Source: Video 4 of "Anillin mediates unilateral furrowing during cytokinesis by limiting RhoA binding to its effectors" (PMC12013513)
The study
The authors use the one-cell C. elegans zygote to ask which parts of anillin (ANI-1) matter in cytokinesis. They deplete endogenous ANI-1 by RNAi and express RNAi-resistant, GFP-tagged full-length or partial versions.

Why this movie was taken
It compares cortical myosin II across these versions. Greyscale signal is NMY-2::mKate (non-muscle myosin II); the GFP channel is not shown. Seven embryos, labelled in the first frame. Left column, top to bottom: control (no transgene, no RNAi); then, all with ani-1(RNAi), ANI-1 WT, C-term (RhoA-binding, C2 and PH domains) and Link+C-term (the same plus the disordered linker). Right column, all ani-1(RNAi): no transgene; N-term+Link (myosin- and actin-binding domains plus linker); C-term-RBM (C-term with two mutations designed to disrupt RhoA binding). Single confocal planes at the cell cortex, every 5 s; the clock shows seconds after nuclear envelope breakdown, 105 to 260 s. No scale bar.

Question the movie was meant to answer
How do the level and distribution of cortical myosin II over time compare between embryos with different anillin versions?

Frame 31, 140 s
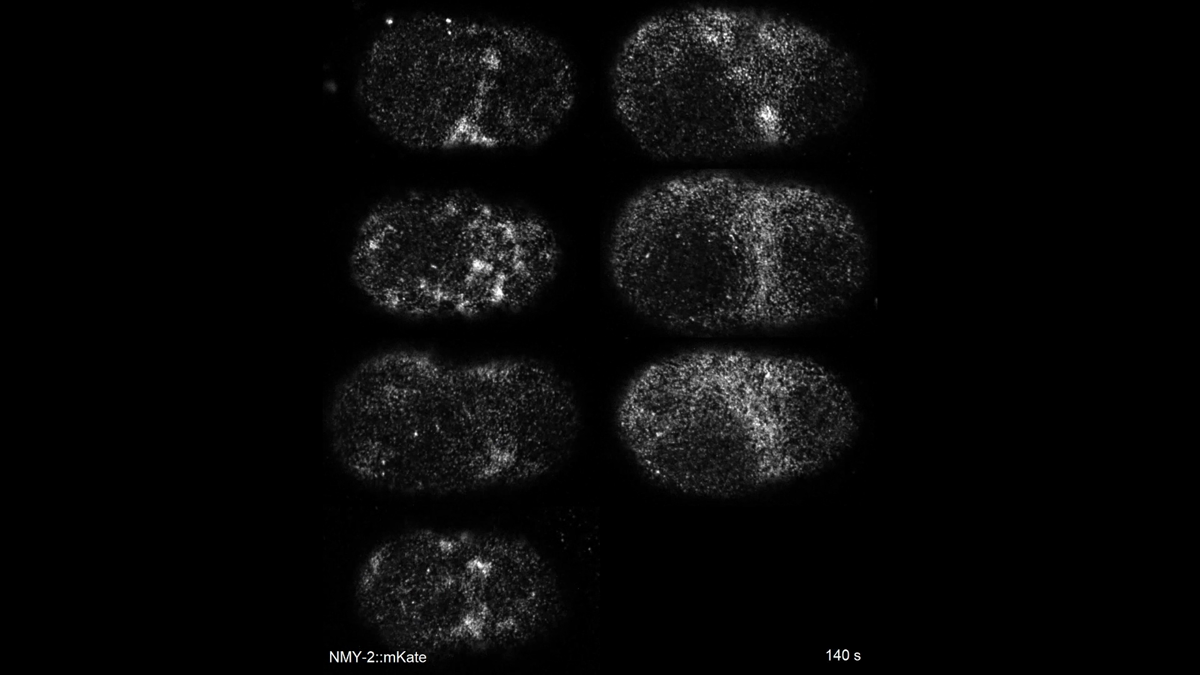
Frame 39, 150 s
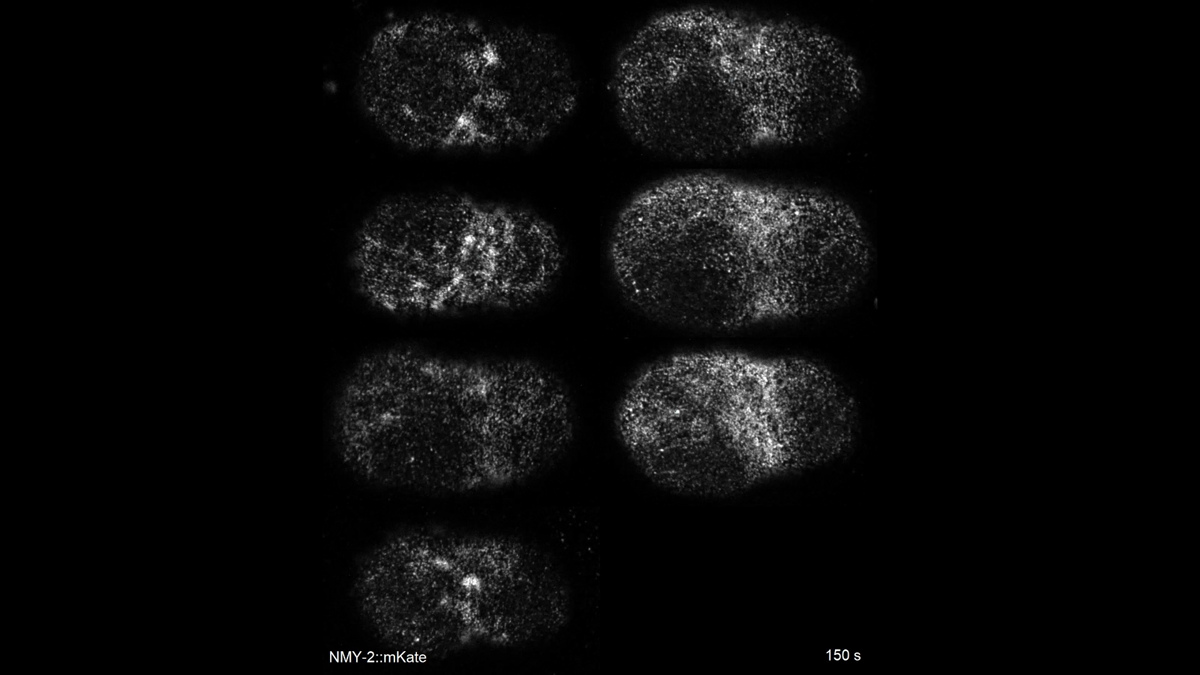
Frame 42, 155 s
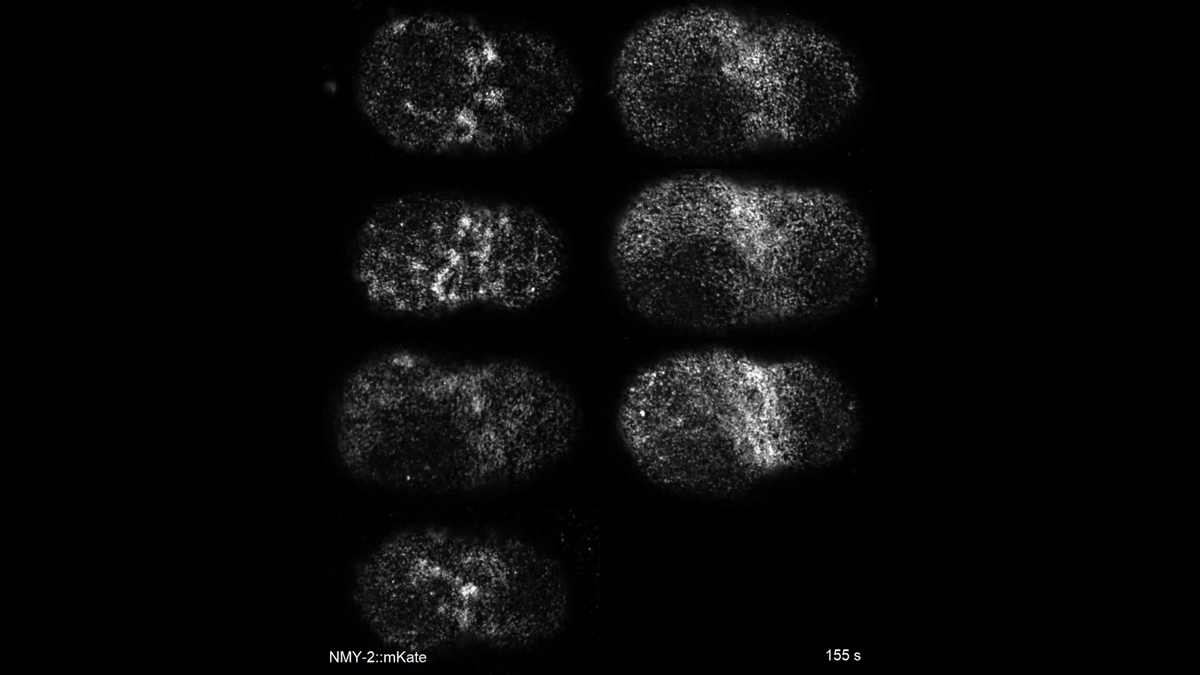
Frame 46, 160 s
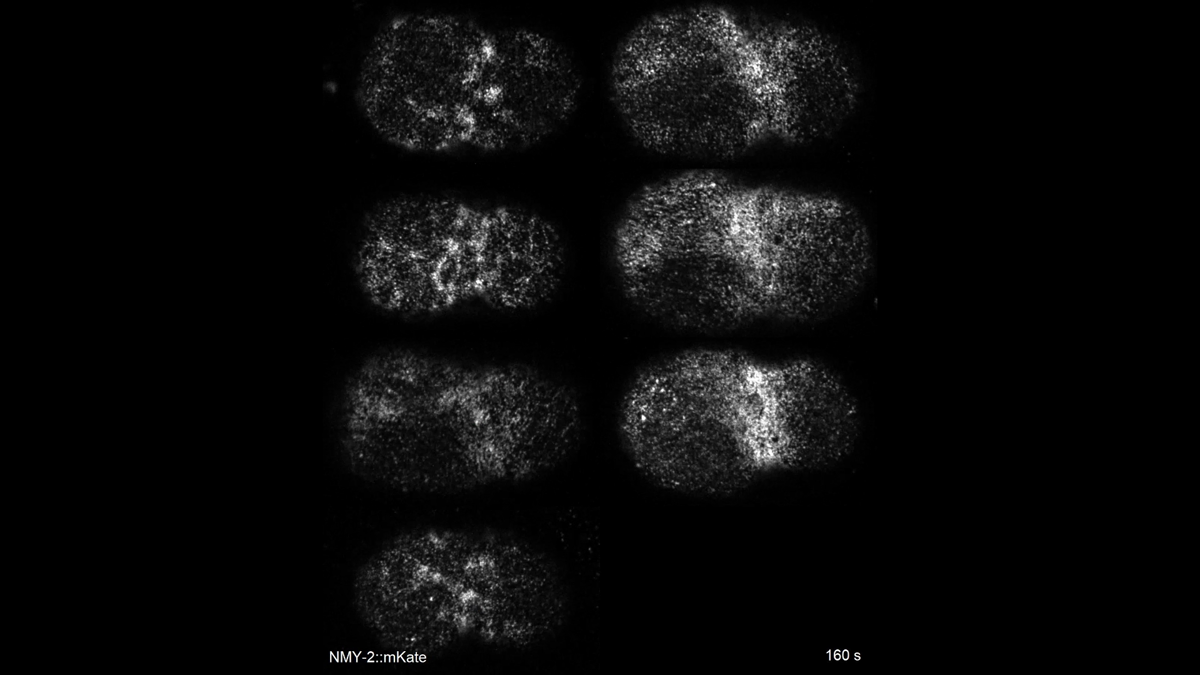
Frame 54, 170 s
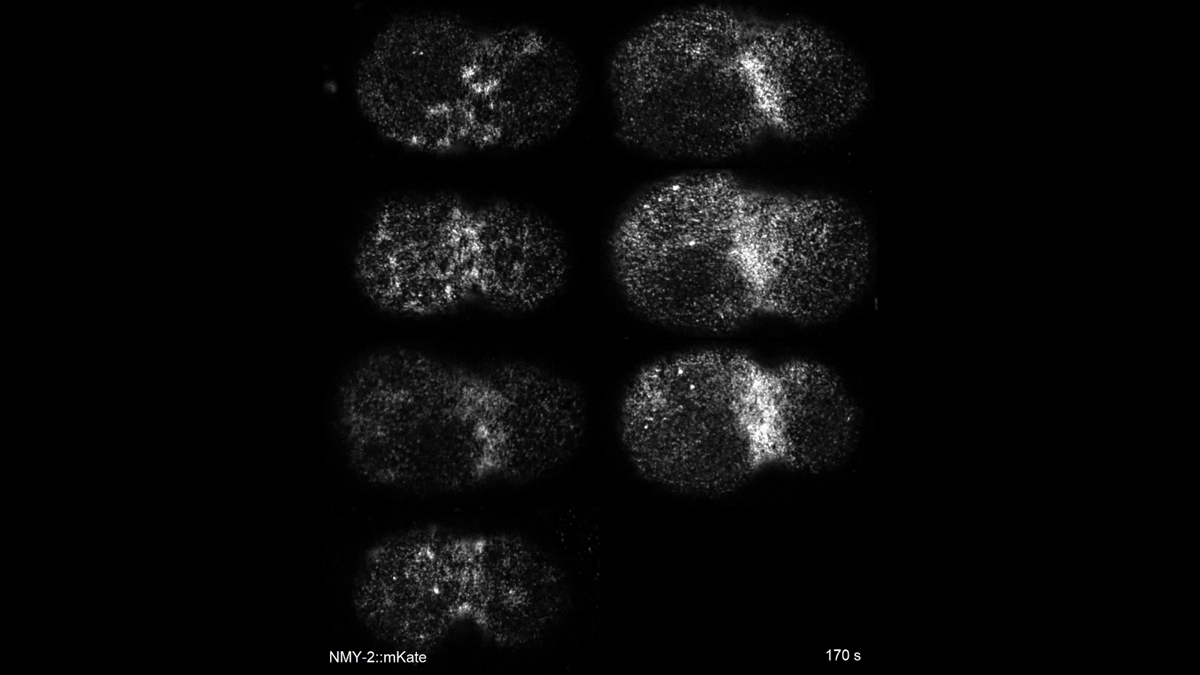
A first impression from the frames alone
Disrupting RhoA binding in the C-term fragment goes with a much denser myosin band, as if RhoA-bound anillin restrains recruitment. C-term-RBM builds a broad, dense NMY-2 band that becomes the brightest waist in the movie by 175 to 195 s. C-term, which differs by two designed mutations, has soft patches and then a slim, weaker band. ani-1(RNAi) and N-term+Link, which also lack a RhoA-binding anillin, have dense bands too. C-term lacks the myosin- and actin-binding domains, so a simple scaffold does not explain the low level. Inference: anillin's RhoA contact may shorten RhoA activity, sequester active RhoA or promote negative feedback. One embryo per condition and unknown display scaling limit this.

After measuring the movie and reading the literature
Anillin's RhoA contact holds back division-ring myosin
In the one pair of worm embryos shown, the one whose anillin fragment cannot grip the switch protein RhoA builds about twice as bright a myosin band at the division site; the authors report this contrast themselves, and their averages over many embryos show a gap of only about 20 per cent.

When a cell divides, active RhoA turns on Rho kinase and formin, which load the equator with myosin II. Anillin also binds active RhoA. The question was whether an anillin C-terminus that cannot bind RhoA leaves more equatorial myosin than the same fragment with binding intact.

First, what is missing. The movie holds one embryo of each kind, the pair is in none of the five other movies opened, and the paper's figure shows no direct test between these two groups. Bars read by eye give a rough p of 0.2 for that comparison.

In this one pair, the difference is real. At 180 s the mutant band reads 190 grey levels and the intact fragment 87. All three embryos lacking a RhoA-binding anillin exceed all four that have one. The excess is clear by 140 s, before deep furrowing. Clipping hides part of the mutant's signal. Two corrections are needed: the band is denser but hardly broader, and the mutant embryo is brighter all over beforehand. Correcting for that shrinks the gap from 2.2-fold to 1.3-fold and puts N-term+Link first.

The wider rule, more myosin without a RhoA-binding anillin, shows in raw brightness in three of three myosin movies, but in Video 1 it vanishes after normalisation. RHO-1 itself does not rise in Video 3.

The source paper was built around this result. Figure 4 is titled for it, averages 10 to 18 embryos per group, and the text says the mutant was made to confirm it. The mutant loses RHO-1 binding in vitro and, though well expressed, never gathers at the cortex. Depletion raises myosin, Rho kinase and formin but not RHO-1. The authors conclude that anillin covers the effector site of RhoA. So one of the first reader's three guesses, sequestration, is the published model; shortened activity and feedback get little support, though no active-RhoA sensor was used.

Some evidence pulls the other way. The mutation removes RhoA binding and cortical presence together, so loss of septin-linked actomyosin removal, proposed by a reviewer and foreshadowed in PMC7575755, could contribute. In the constricting ring the GFP-tagged C-terminus leaves myosin above control, and a C-terminus co-expressed with the N-terminal half still shows raised ring myosin.

Verdict: correctly seen, reported in the paper, overstated in size by the chosen embryos, and not new. Scored low.

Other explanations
1) Embryo choice, clipping and overall brightness explain most of the SIZE of the gap: about 0.85. For: brighter before the band forms, ratio falls to 1.3 when corrected; figure means differ about 1.2-fold with overlapping dots. Against as a full explanation: direction survives correction and agrees with the group means. 
2) As an explanation of the direction too, chance: about 0.15-0.2. For: no direct test, rough p about 0.2. Against: RBM exceeds both control and WT in Fig. 4D. 
3) Slower actomyosin disassembly without anillin-septin, rather than more RhoA signalling: about 0.25, possibly alongside the main explanation. For: reviewer 2, the model in PMC7575755. Against: ROK and formin also rise on depletion; the excess is present at 140-160 s, during assembly. Not tested in RBM embryos. 
4) Altered RhoA lifetime or GAP/GEF feedback: about 0.1. Against: IT-RHO-1 level and FRAP unchanged on depletion. But that is total, not active, RHO-1, and the authors cannot entirely exclude it. 
5) RBM is a gain of function beyond the null: about 0.03. The movie shows RBM above ani-1(RNAi); the Fig. 4D mean is not (about 1.35 against 1.46). 
6) Focal plane alone: about 0.05; not testable in single planes.

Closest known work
PMC12013513 (source, opened): same finding, same movie, with group n and mechanism; nothing biological is left as new. PMC7575755 (opened, passages; 2020 hypothesis article): anillin and septins take Rho1 and membrane from actomyosin and promote its disassembly; same idea of withdrawing Rho, but a hypothesis built on fly cells, no worm RBM myosin measurement in the passages read. PMC10709429 (opened, introduction passages only): anillin-dependent tuning of asymmetric ring closure in the worm; no RBM comparison seen. PMC6063732 (abstract only): ring myosin and anillin rise together during constriction. Sun 2015, Budnar 2019, Carim and Hickson 2023 and Lebedev 2023 were seen only as cited by the source, not opened.

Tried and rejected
Repeated or spliced frames: each time point held for 3-4 file frames, no splice in the range used. Uneven black level: corner background is 0 in all panels, but display gain cannot be recovered. Clipping: real in RBM, and it shrinks the gap. Waist geometry as the cause: the gap is there at 140-160 s, before deep ingression. RBM above the null: true of these embryos, not of the means. Video 1 as normalised support: failed, 3.4 against 3.6. Video 2 raw peak: slightly lower with ani-1(RNAi), 141 against 147. Dot-by-dot digitising of Fig. 4D: dropped, resolution too low, so the p of about 0.2 rests on bar and whisker heights read by eye.

